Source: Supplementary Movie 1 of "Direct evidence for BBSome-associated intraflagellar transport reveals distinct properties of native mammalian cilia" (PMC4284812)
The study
The authors use adenovirus, given through the nose to mouse pups, to express fluorescently tagged proteins in olfactory sensory neurons. They image the freshly dissected, living olfactory epithelium face-on to study the many cilia that project from each neuron's dendritic knob.

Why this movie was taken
It examines components of the motor complexes linked to IFT. There are three greyscale panels, labelled in the frames: left, Kap3a:GFP (a subunit of heterotrimeric kinesin-2); middle, Kif17:mCitrine (homodimeric kinesin-2); right, Dync2li1:GFP (a component of the ciliary dynein complex). Brighter signal means more tagged protein. No mutant or drug treatment is indicated. Imaging is by TIRF microscopy in 35 °C artificial cerebrospinal fluid; the methods give 200 ms exposures and series of 2-3 min, captured at 5-10 Hz. The exact frame interval of this file is not stated and no clock is printed. A scale bar is drawn at lower left, but its length is not given.

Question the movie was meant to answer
Where is each tagged motor component found in these cilia, and does its signal change position over time, and if so, how?

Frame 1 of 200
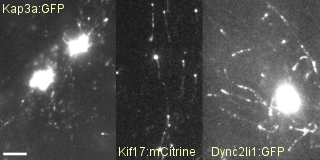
Olfactory sensory neurons meet the airway through a dendritic knob, from which many long, thin cilia spread across the epithelial surface carrying the odour-transduction machinery. Cilia make no protein of their own, so in cilia generally, trains of IFT particles ride the axonemal microtubules: kinesin-2 motors drive them from basal bodies toward the tips, and cytoplasmic dynein-2 brings them back. The movie asks whether tagged subunits of heterotrimeric kinesin-2 (Kap3a), homodimeric kinesin-2 (Kif17) and the dynein complex (Dync2li1) enter these cilia and travel along them.

At the start, all three appear in cilia as discrete clusters rather than an even fill, as expected if motors are grouped on trains. Kap3a is concentrated in two knobs, with small puncta strung along the cilia leaving them. Dync2li1 also loads its knob heavily, probably a reserve around the basal bodies, though saturation hides its arrangement; its cilia carry beads and longer streaks, some along curved or looped stretches. Kif17 marks thin, roughly parallel cilia with no obvious knob in the field, so these are probably distal segments; its brightest spots, some at the visible ends of the lines, could be tip accumulations or trains in transit. One frame cannot separate moving from parked clusters, or give direction.

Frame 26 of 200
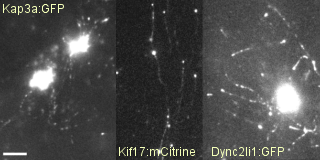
Motors already run both ways along these cilia while the large pools hold their places, so the puncta are traffic and not fixed beads. In one Dync2li1 cilium beside the knob, the streak at the visible end separates into a spot that stays and a cluster that moves slowly back toward the knob. At other visible ends, short Dync2li1 streaks run outward and condense into end spots. The curved segment below the knob thins while part of its signal moves toward the spot at its far end, so departure explains the fading better than lifting out of the TIRF field, though some lifting cannot be excluded. Kap3a puncta step outward along a cilium that leaves the lower knob.

Most bright Kif17 end spots do not move, which favours tip pools; Kif17 gathers at ciliary tips in other systems too (PMC5808637). The brightest cluster is different: it advances along its shaft, and a fainter cluster follows it at about the same distance, while the bend in that shaft stays put. A large Kif17 load travelling on a stationary cilium fits this best.

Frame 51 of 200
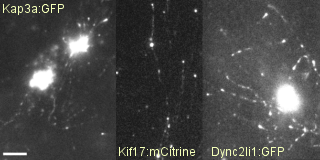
Outward and inward dynein-complex clusters share the same cilia and pass one another. In one Dync2li1 cilium extending from the knob, a cluster runs outward from the middle of the shaft and, near the far end, meets one drifting back toward the knob; they overlap as a single brighter spot at the close of the interval. In a cilium below the knob, a bright outward cluster likewise crosses slower inward ones. Outward runs are about two to three times as fast as inward runs. Outward movement of a dynein subunit fits its being carried to the tip on kinesin-driven trains. Another outward cluster reaches a visible end beneath the knob and joins the spot there. Kap3a clusters also move outward, along a cilium leaving the lower knob and around a loop beyond it, while the knobs stay in place.

The brightest Kif17 cluster glides toward a smaller fixed spot, somewhat faster than before, with the fainter cluster still following at nearly constant spacing. The shaft keeps its curved path and other Kif17 end spots stay put, so travel along the cilium remains the better reading. Matched speeds could also reflect coupling between the two loads.

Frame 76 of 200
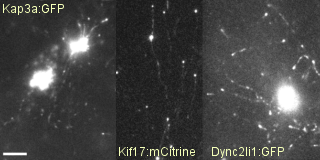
Kif17 travels as several separate loads toward the visible end of one cilium. The brightest cluster reaches the smaller fixed spot and overlaps it, while the fainter cluster behind advances at the same pace. A third, still fainter cluster now stands clear farther back and moves the same way. The shaft's bends have not shifted, so this looks like a convoy on a stationary cilium more than a cilium sliding lengthwise, though the constant spacing leaves some form of coupling possible. In neighbouring cilia, faint Kif17 puncta also run toward stationary end spots.

Dynein complexes arrive and leave. A short Dync2li1 streak appears behind one end spot and moves into it, so it is an arrival and not a release. At another visible end, signal begins to draw back toward the knob. In the cilium where two clusters met, they separate again: the outward one fades as it nears the far end and the inward one continues toward the knob. Kap3a signal weakens in cilia below the lower knob but not in short ones above the upper knob, which uniform bleaching would not explain; one Kap3a cluster keeps moving outward around the loop.

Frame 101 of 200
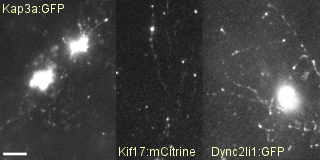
The largest Kif17 load passes the fixed spot and continues toward the end of the cilium, and the spot reappears behind it, unmoved but dimmer. Other Kif17 end spots change much less over the same interval, so bleaching alone is an unlikely cause; some of the deposit may have joined the passing load, though this is a guess. The two fainter clusters behind keep the same pace, and the shaft keeps its shape. The overlap was therefore a pass by moving cargo. The fixed spot could be a stalled deposit on this cilium or the tip of another one crossing it.

Dync2li1 end pools are fed by arriving clusters. A bead runs down a short distal streak until it merges with the end spot, and in a cilium below the knob a second outward cluster reaches the same end as one that arrived before it and stayed. In another, a cluster leaves the end spot and drifts back toward the knob, passing an outward one. Faint beads briefly lie between one short streak and a distant end spot, perhaps part of one cilium coming into the TIRF field. Beyond the knobs, one Kap3a cluster climbs steadily along its cilium, and others move toward the upper knob. The polarity of those last cilia is uncertain.

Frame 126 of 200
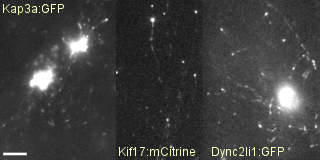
The largest Kif17 load keeps a nearly steady pace toward the end of its cilium, drawing farther from the fixed spot it passed. A faint cluster that separated behind it after the pass runs in the same direction, and the two older followers also advance. At the same time, weak Kif17 signal farther back on the same path drifts slowly the other way. Opposite movements on a path whose bends stay fixed are hard to reconcile with one sliding cilium and fit two-way transport. Neighbouring Kif17 tips stay anchored while a cluster in one approaches its end spot, so Kif17 delivery to tips is not confined to one cilium.

A Dync2li1 cluster in a cilium below the knob passes through the crossing with another cilium without stopping and heads for its own end spot, while slower clusters in nearby cilia return toward the knob. The beads between two distant deposits are no longer visible, which fits a stretch moving in and out of the TIRF field or clusters clearing it. The Kap3a cluster that was climbing its cilium dims and stretches but keeps going, and another follows on the same loop. An isolated stationary Kap3a spot fades by about two fifths.

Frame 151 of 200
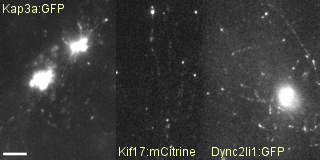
The largest Kif17 load nears the end spot of its cilium at its usual pace. The bend and the fixed spot behind it hold their places, as expected if the cilium is a stationary track. The fainter cluster that has followed throughout runs onto the fixed spot and can no longer be told from it, while the third cluster continues behind. Other Kif17 tips stay anchored, and in a neighbouring cilium a Kif17 cluster keeps moving toward its end.

Dynein complexes are still being delivered. In a Dync2li1 cilium beside the knob, an outward cluster stops partway along the visible path, condenses and stays there, so clusters can park before the point earlier ones reached, or this is the tip of an overlapping cilium. In another, beneath the knob, a cluster reaches the end spot just as the interval closes. The short streak at a third end is a cluster still closing on its end spot, not the spot spreading. Inward runs go on too, including a slow one in the curved cilium below the knob. A Kap3a cluster pauses and then resumes moving outward from the lower knob. The knobs remain loaded, but saturation hides their true level while the saturated area shrinks, probably through bleaching.

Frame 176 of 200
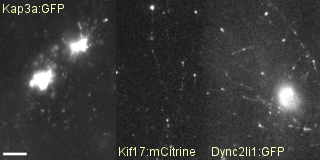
The largest Kif17 load reaches the end spot of its cilium and halts there about midway through the interval. Its destination became far brighter than the original end spot on merging, so the load has joined a tip pool, at least for now. The third Kif17 cluster, far behind on the same shaft, keeps advancing after the large one halts. This separates the two movements: the clusters are not carried by one sliding cilium, and each is moving along it. At another Kif17 end spot a small bead emerges just behind the tip, while faint clusters approach along the shaft.

Dync2li1 traffic explains several changes at the ends. A streak beneath the knob finishes running into its end spot and condenses. The short bar near the crossing of two cilia forms as an outward cluster comes up to that crossing, and another cluster leaves it along the other branch. In the arched cilium one faint cluster moves toward the end spot while another moves away, so the weaker end deposit need not mean net emptying. A Kap3a cluster moves outward in the cilium leaving the lower knob and another continues around the loop.

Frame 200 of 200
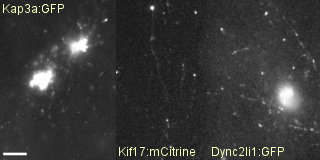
The largest Kif17 load stays at the ciliary end, with no measurable advance through the interval, while the third cluster on the same shaft goes on moving toward it. Delivery followed by retention at a tip now fits better than a cilium that straightened until it ran out of slack. At another Kif17 end, the spot holds for most of the interval and then loses more than half its signal, while a small bead sits a little farther back along the shaft. That fits release from a tip pool, but the amount leaving in the bead is much less than the amount lost, so lifting out of the TIRF field may contribute.

The Dync2li1 bar below the knob breaks up because its clusters move on. Some run outward along the horizontal branch toward its end spot and two walk out along the crossing branch, which briefly gives the cross shape; two cilia need not shift apart. Dync2li1 end spots elsewhere mostly persist. A Kap3a cluster continues outward from the lower knob, another moves back, and one end spot above the upper knob stays loaded. All three components therefore combine lasting pools with moving clusters, outward runs being faster than inward ones where both are clear.

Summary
In cilia generally, kinesin-2 carries IFT trains outward along the axoneme and dynein-2 returns them. No clock or frame interval is given, so times here are frame numbers and speeds are relative. Throughout frames 1-200, Kap3a and Dync2li1 are concentrated in dendritic knobs, probably as reserves near the basal bodies, while smaller clusters travel along the cilia. Dync2li1 clusters run outward from the knob and inward toward it on the same cilia, crossing one another (for example near frame 50). Many outward clusters end at visible end spots, which persist, fill or fade; one parks partway from about frame 137. Kap3a clusters also run both ways. Kif17 marks shafts and mostly anchored end spots, probably tips, with faint clusters moving toward them. Its largest cluster advances on a fixed curved path, passes a stationary spot near frame 76, and halts at an end spot by about frame 169. I first read this as a moving or sliding cilium. The fixed bends, the slow opposite movement on the same path, and a later cluster that keeps moving after the large one halts favour transport. Signal declines overall, especially for Dync2li1, and bleaching probably contributes.

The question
Largely yes. Kap3a and Dync2li1 occupy knobs, ciliary puncta and some end spots; Kif17 occupies shafts and end spots. No Kif17 knob is in view, so its absence from knobs cannot be claimed. All three signals change position as discrete moving clusters. Dync2li1 shows clear runs in both directions (frames 1-200). Kap3a does too, most clearly outward along a cilium from the lower knob, though the polarity of the tangled cilia between the knobs is uncertain. Kif17 moves mainly toward its end spots (frames 1-200), with slower, fainter movement away. Outward runs cover roughly 1.2-2.7 scale-bar lengths per 100 frames, and inward runs about 0.3-1. Some Kap3a movement away from the lower knob is as slow as the inward runs. For Dync2li1 the outward runs are about two to three times as fast. Absolute speed needs the frame interval and scale. The tip end of Kif17 cilia is inferred from their end spots, because their bases are out of view. This movie shows the motor subunits moving; it does not by itself show which motor drives each run.

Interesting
1. The largest Kif17 cluster passes a fixed spot, which afterwards is more than a third dimmer while neighbouring end spots change less (frames 51-101). It may have collected motors from a stalled deposit, or the spot may have changed for another reason. I am confident of the pass and the halt at the end, but not of any transfer. Co-imaging Kif17 with an IFT subunit and a membrane marker would show whether such loads are trains and whether the spot lies on the same cilium.

2. Several end-spot streaks that look like release are clusters arriving (for example Dync2li1 at frames 63-75 and 145-157), while slow inward clusters leave other ends. Tips may therefore hold pools that exchange with passing trains; in *Chlamydomonas*, anterograde trains convert to retrograde ones at the tip (PMC11349379). I am confident of the directions, less of how much stays. Photobleaching or photoactivating single tips would measure exchange.

3. Knob pools stay in place beside rapidly changing ciliary traffic, so only a small fraction may enter cilia at once. Confidence is low, because the knobs are saturated, their saturated area shrinks through the movie and the proteins are virally expressed. FRAP of knobs at low exposure, with endogenously tagged proteins, would test this.

